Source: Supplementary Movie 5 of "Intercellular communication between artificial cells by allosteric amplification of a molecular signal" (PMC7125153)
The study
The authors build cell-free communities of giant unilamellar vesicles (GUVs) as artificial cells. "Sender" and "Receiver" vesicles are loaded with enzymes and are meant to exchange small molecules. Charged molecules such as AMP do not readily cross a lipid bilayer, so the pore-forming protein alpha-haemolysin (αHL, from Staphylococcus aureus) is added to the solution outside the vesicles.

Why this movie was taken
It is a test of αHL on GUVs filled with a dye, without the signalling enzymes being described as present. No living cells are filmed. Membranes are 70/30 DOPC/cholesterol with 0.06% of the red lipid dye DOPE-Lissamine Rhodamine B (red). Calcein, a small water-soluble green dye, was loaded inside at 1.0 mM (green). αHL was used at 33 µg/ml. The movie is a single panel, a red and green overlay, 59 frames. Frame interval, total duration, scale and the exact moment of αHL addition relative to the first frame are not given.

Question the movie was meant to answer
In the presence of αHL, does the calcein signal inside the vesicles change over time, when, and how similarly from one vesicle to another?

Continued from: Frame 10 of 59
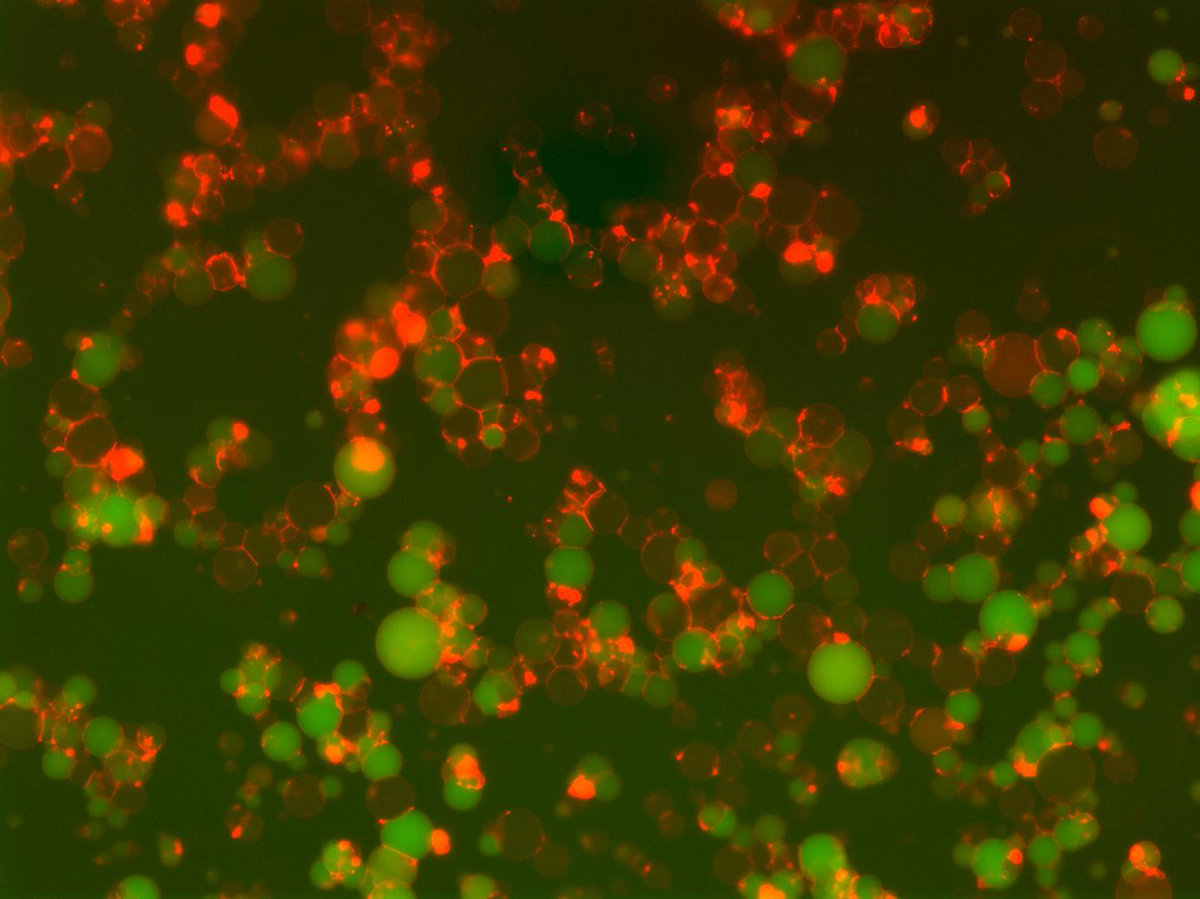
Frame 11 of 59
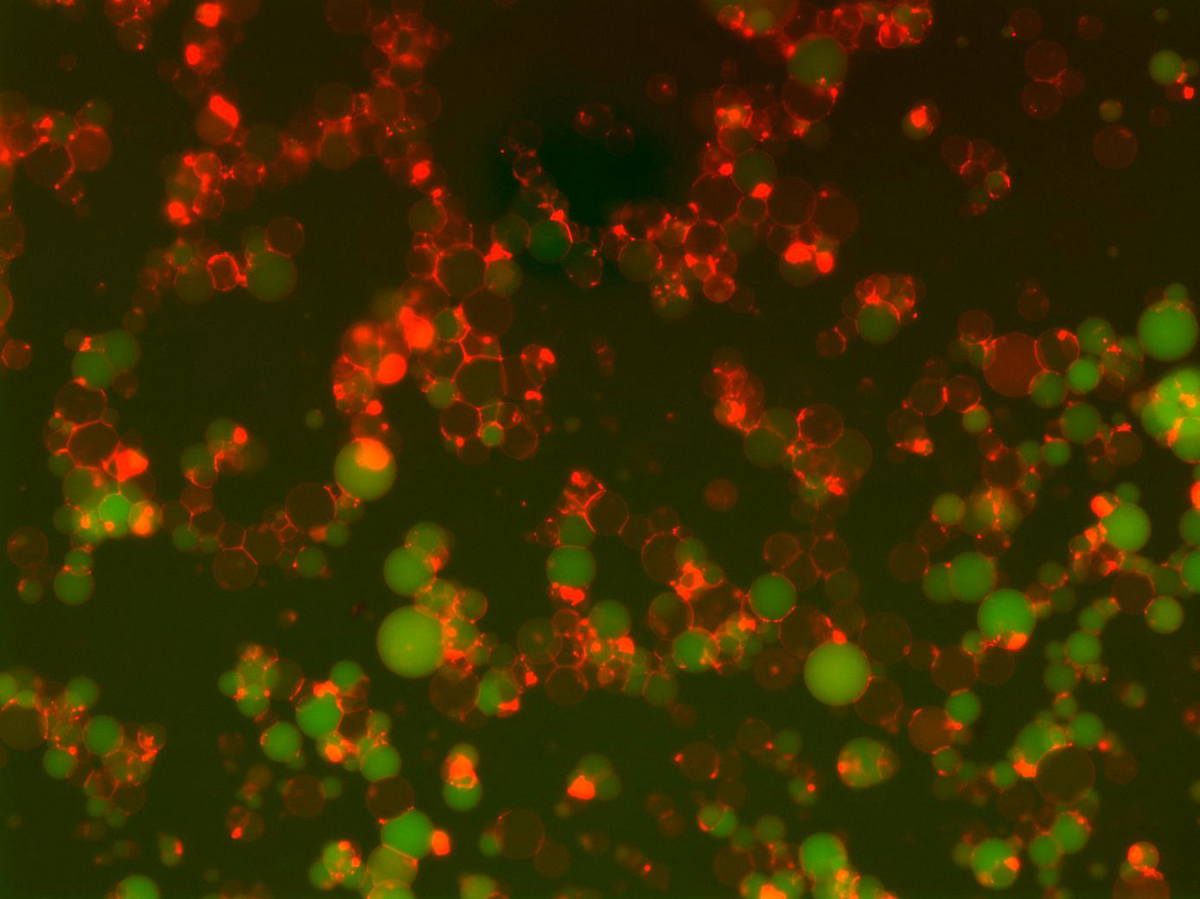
The left-hand chain shows that apparent loss need not mean leakage. Two filled lumens again lie side by side where frame 10 showed one, and each is dimmer than that single lumen, as expected if light from two stacked vesicles had added together. The adhering pair swung over one another and back, keeping separate calcein pools. The clump-laden cluster below also keeps rearranging, and its changing bright area probably reflects overlap more than transport.

A clearer loss occurs in the upper central cluster, where a filled vesicle wedged between two smaller ones goes dark while both neighbours keep their dye. Rhodamine-lipid walls remain at the site, consistent with rapid outflow through αHL pores, but the lower neighbour moves slightly inward, so rupture is also possible.

Elsewhere escape has nearly paused. The solution dims with the lumens, so the shared fading is not leakage, and the largest bright vesicles still hold their calcein.

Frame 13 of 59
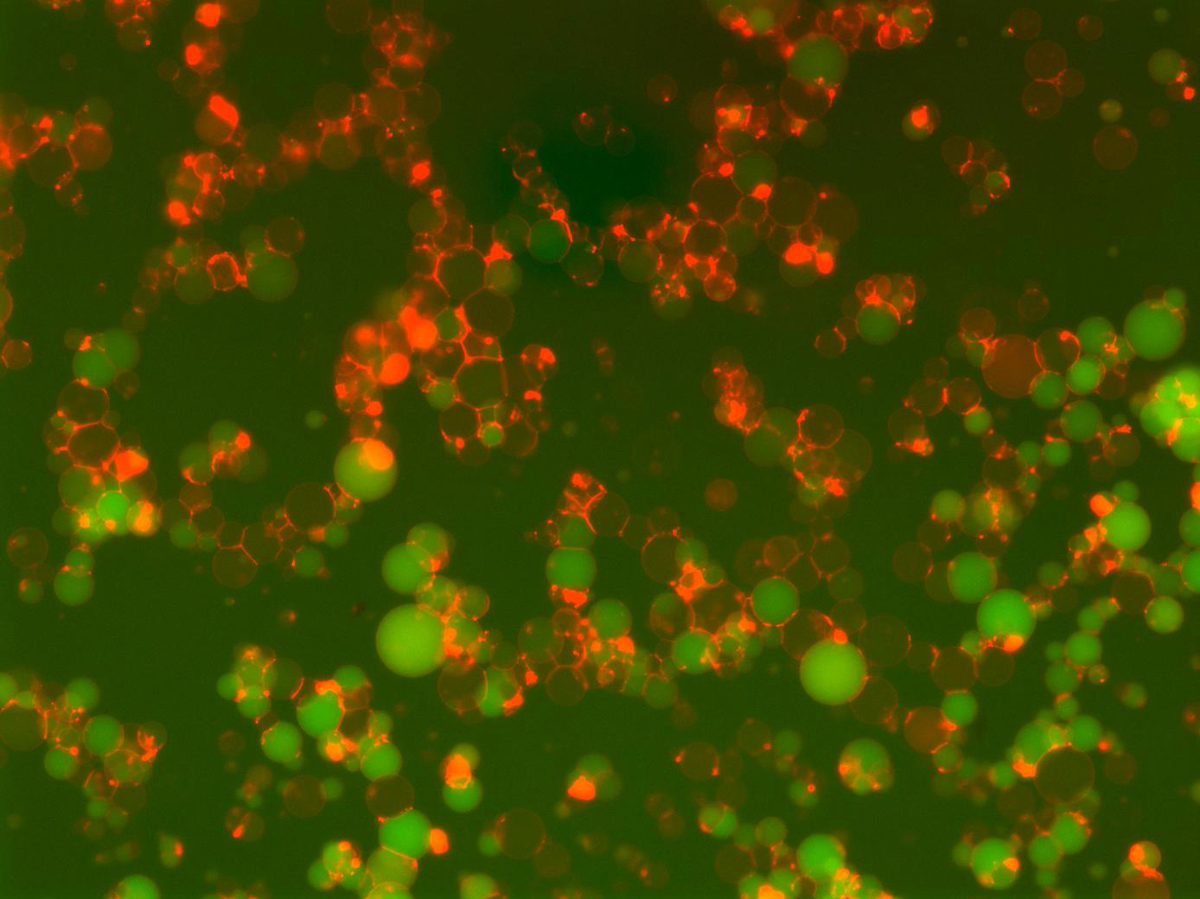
Calcein escape resumes in a few vesicles while most lumens stay closed. In the touching pair just above the large, clump-bearing vesicle on the right, the smaller member holds its dye through frame 12, then loses most of it by frame 13. A faint round body remains and its larger partner stays filled, which favours rapid outflow through αHL pores over bursting and again shows that adhesion does not join their contents. The filled vesicle at the upper right edge follows a gentler course: it dims over two frames but keeps its shape, as expected if fewer pores are open.

Both losses run against a field-wide brightening of the solution, so they are real, while the apparent gain in other lumens is not dye uptake.

A free, already emptied vesicle drifts steadily past the chain right of centre: it lies below a filled vesicle at frame 11, overlaps it at frame 12 and the emptied group above at frame 13, having moved at a similar pace since frame 9. It shows that intact vesicles are carried by flow above or below the adhering ones, so an empty site alone does not prove rupture.

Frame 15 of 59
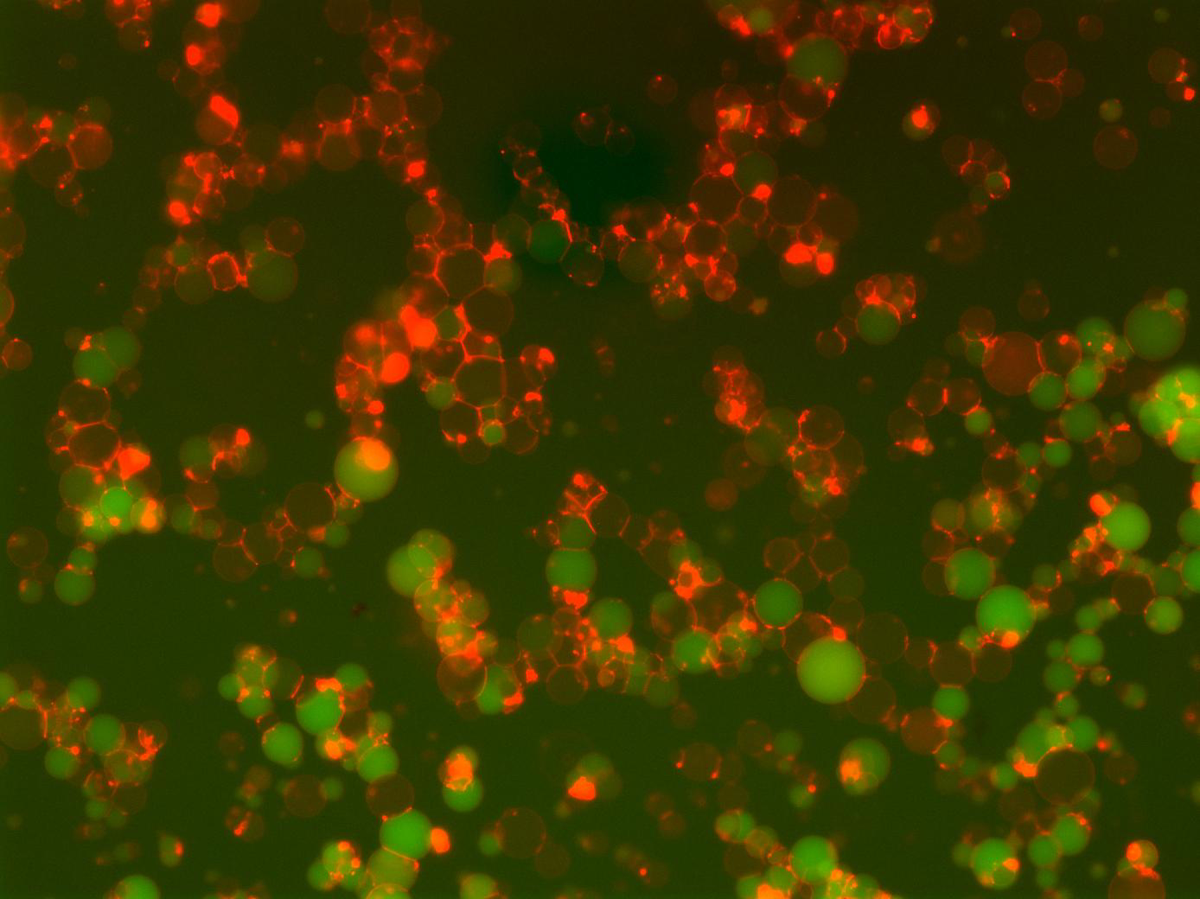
The largest filled compartment, left of the lower centre, is lost abruptly. It holds its calcein through frame 14, then by frame 15 the whole vesicle is gone, leaving no dim round body. The small vesicles that adhered to it keep much of their dye and close up into a tighter column, while the filled pair above swings into greater overlap, as if freed from an anchor. Bursting is likeliest: a faint rhodamine-lipid haze lies beside the column in the vacated space, and the vesicle had been swelling, its diameter up by about 8% since the first few frames. Its lost calcein contrast over that time is no more than the wider spread of the same dye would give, so it swelled while still sealed. Osmotic water entry would do this and raise membrane tension, with or without αHL pores; intact detachment cannot be fully excluded. Any released calcein evidently dispersed before the frame was taken.

The filled vesicle near the upper right corner behaves differently: it drains to a clear rhodamine-lipid outline in place, as expected for pore outflow. The large vesicle at the top of the right-hand chain fades more gradually and keeps its shape, probably through fewer open pores.

The solution also dims, so the slight fading shared by other lumens is not leakage.

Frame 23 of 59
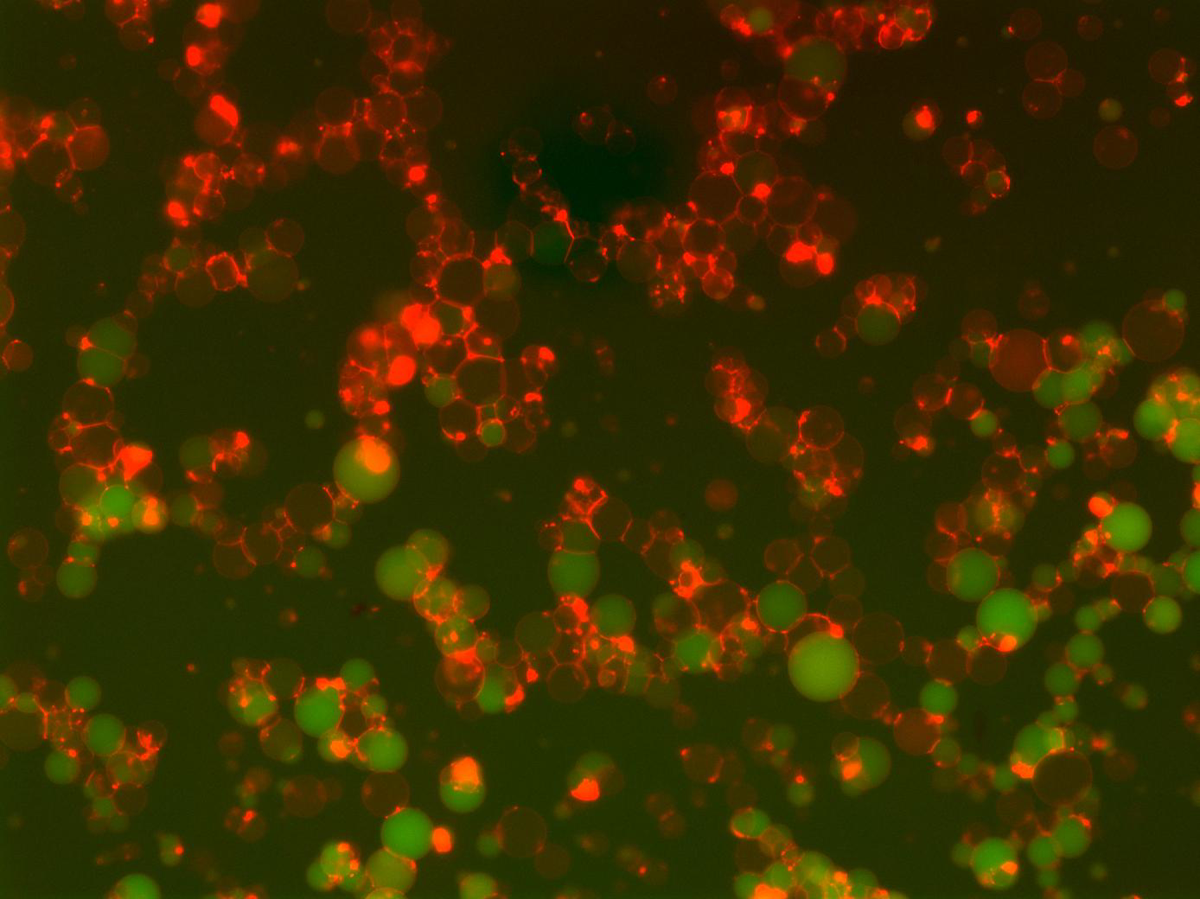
Calcein escape stays slow and selective over this longer interval. The large vesicle at the top of the right-hand chain, already fading at frame 15, loses most of the rest by frame 18 and ends as a full-sized round body with a clear rhodamine-lipid outline. Its loss first quickened and then slowed smoothly without collapse, as αHL outflow through an intact bilayer should look if pores were still being added. The filled vesicle in the small upper-left group fades towards an outline too.

In the lower-left cluster, the lowest filled vesicle keeps its dye through frame 22 and loses about four-fifths of it by frame 23, leaving a dim round body while its neighbours draw together. Rapid pore outflow is likeliest. A large filled vesicle in the cluster at the bottom edge is instead lost whole between frames 19 and 20, and its neighbours shift into the space, so bursting or detachment is likely there.

Several of the largest filled vesicles still retain calcein, and they are swelling: the retained lumens are on average a tenth wider than in the early frames, whereas emptied vesicles keep their size. Water probably enters where solute is trapped, and draining removes that osmotic difference. Swelling also dilutes the dye, which accounts for much of their slow dimming.

The pair left of centre slides partly apart with both lumens filled. The bright right-edge cluster spreads and dims, so reduced overlap may explain part of its loss.

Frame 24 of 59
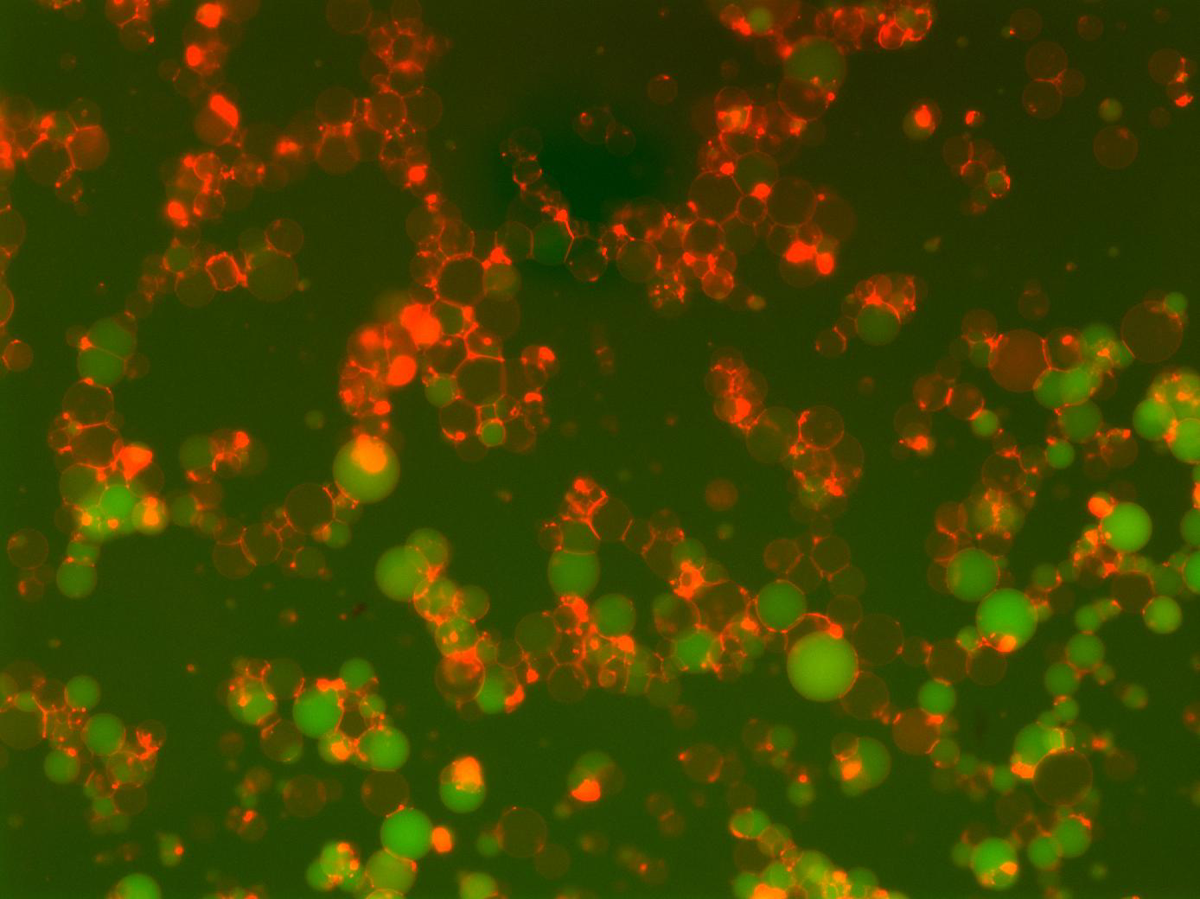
Calcein escape has nearly paused. The large filled vesicles in the lower centre and right-hand chains keep their dye, and the adhering clusters hold their arrangement, with no clear bursting or sliding. The one likely loss is a small filled vesicle at the left edge of the lower-left cluster. It fades while its larger neighbours stay bright, which would fit quick αHL outflow from a small volume, though at the field edge a slight shift could also explain it.

The solution brightens across the whole field, including far from any vesicle. With no matching loss of stored dye, this is fluctuating illumination or scaling, not calcein release, and the slight greening of emptied lumens is not dye uptake.

Membranes still sealed after so many frames probably carry few or no working pores. Permeabilisation therefore advances in scattered single events separated by quiet intervals, not as a steady drain shared by all vesicles.

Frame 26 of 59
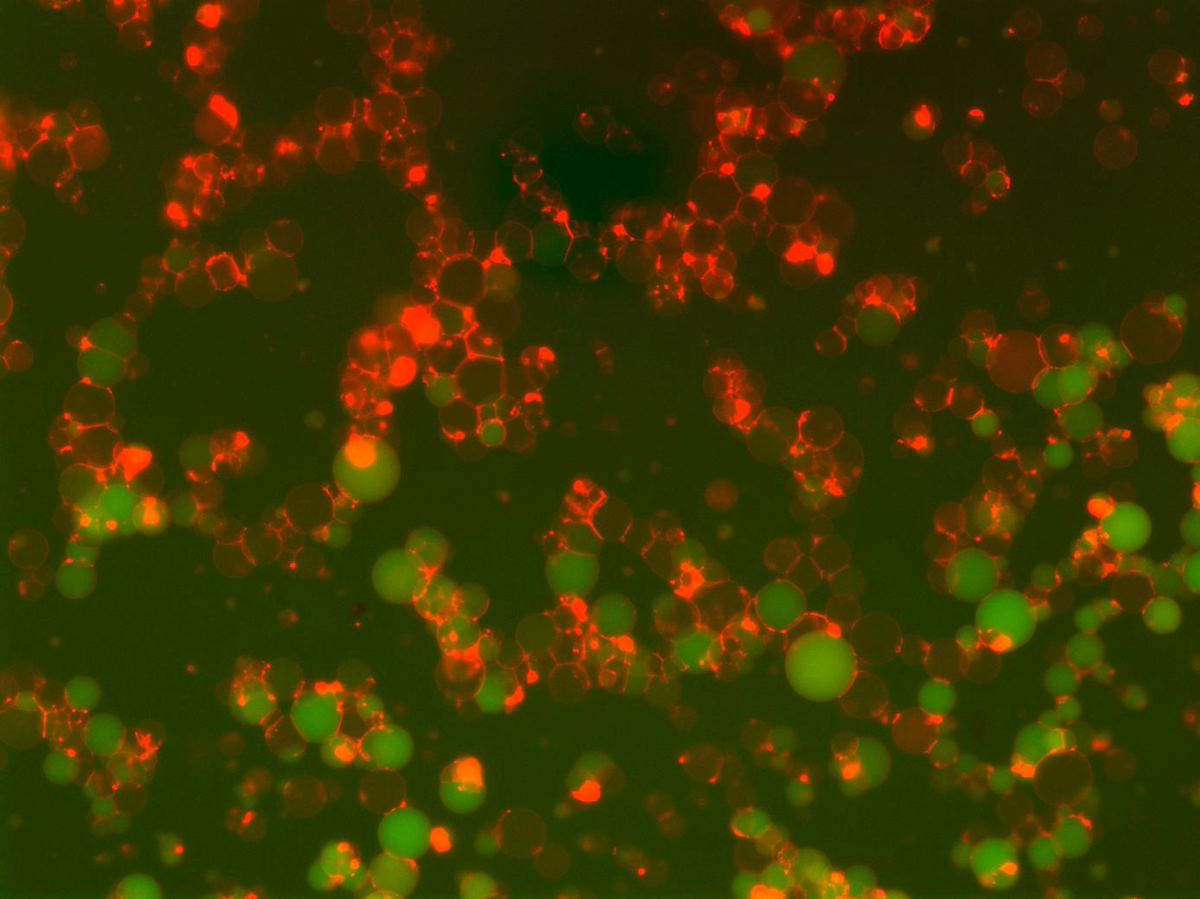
Calcein escape resumes in single vesicles after the quiet spell. In the lower-left cluster, the filled vesicle at the top of the ring keeps its dye through frame 25, then falls to nearly the level of the solution by frame 26. A faint round body remains in its place and the larger filled members around it hold their dye, so rapid outflow through many αHL pores is likelier than rupture. A vesicle that stayed sealed this long suggests that working pores can appear late, perhaps once enough monomers have assembled.

The right-edge cluster loses a filled member differently: the compartment on its inner side vanishes between frames 25 and 26, leaving no clear emptied body, while the vesicle below stays filled. Bursting is probable, but sliding within the cluster or out of view is possible. A small free vesicle near the upper right also disappears, and may simply have drifted.

The solution dims again, so slight fading shared by other lumens is not leakage. The largest filled vesicles remain closed.

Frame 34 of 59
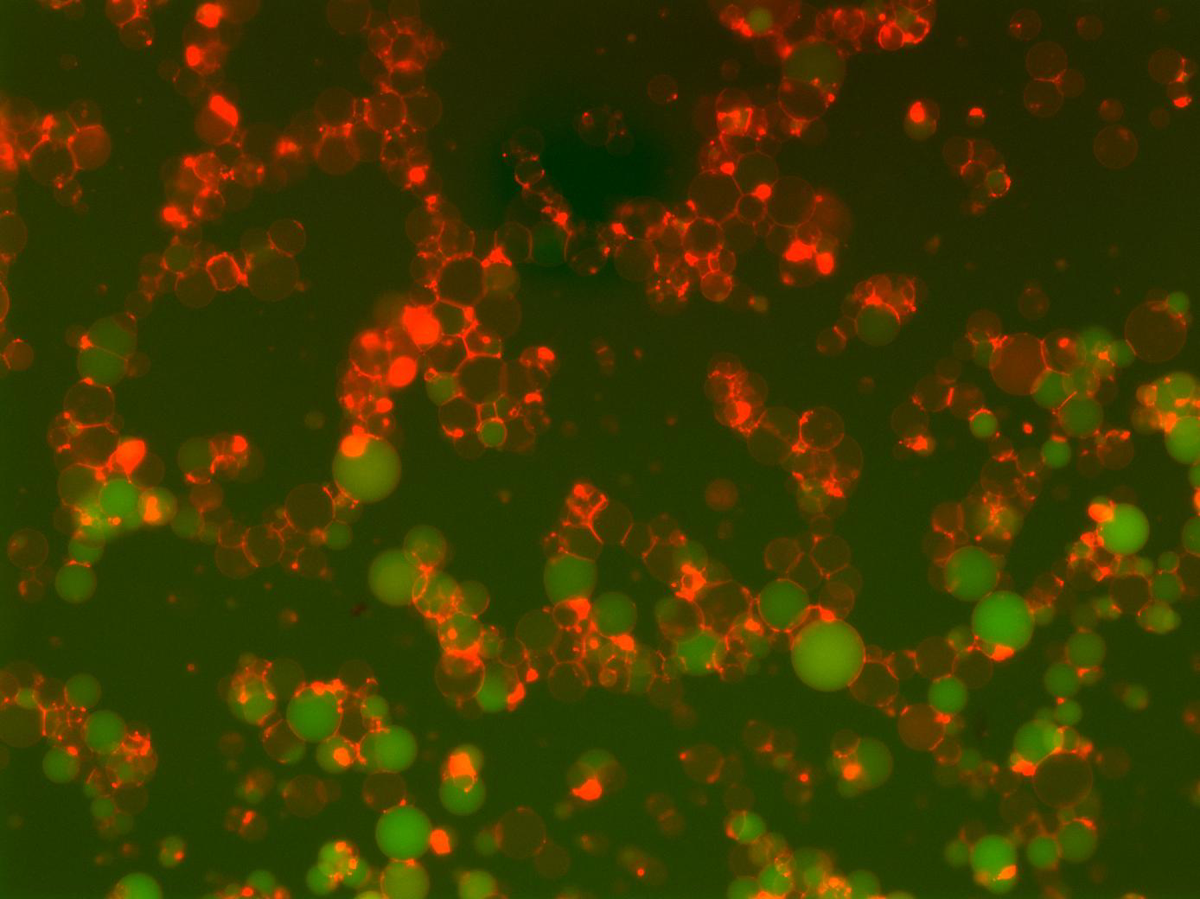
Calcein escape is close to a pause in most of the field across these eight frames: the largest filled vesicles in the lower centre and right-hand chains keep their dye, so their bilayers probably carry few or no working αHL pores. A clear mechanical event stands out. An already emptied vesicle touching the largest filled compartment is missing from its place by frame 34. The filled vesicle shifts toward the vacated space and nearby small vesicles draw in, all without obvious dye loss. Bursting is likely, though detachment is possible. If it burst, a membrane that drained intact can still fail later, so leakage and rupture need not be alternative fates.

At the right edge, a large filled vesicle drains between frames 28 and 30 and leaves a full-sized dark body against its neighbours, as expected for pores. Just below, a filled lumen falls sharply between frames 32 and 33 and becomes misshapen; rearrangement there prevents a firm choice between outflow and rupture. In the cluster above, an overlapping filled pair resolves into flat-walled compartments by frame 27, so its brightness loss may be partly lost overlap.

The solution rises and falls repeatedly without any matching release. Beneath that flicker the retained lumens dim by about a tenth, but they also widen by a few per cent, so dilution by continued swelling can explain nearly all of it.

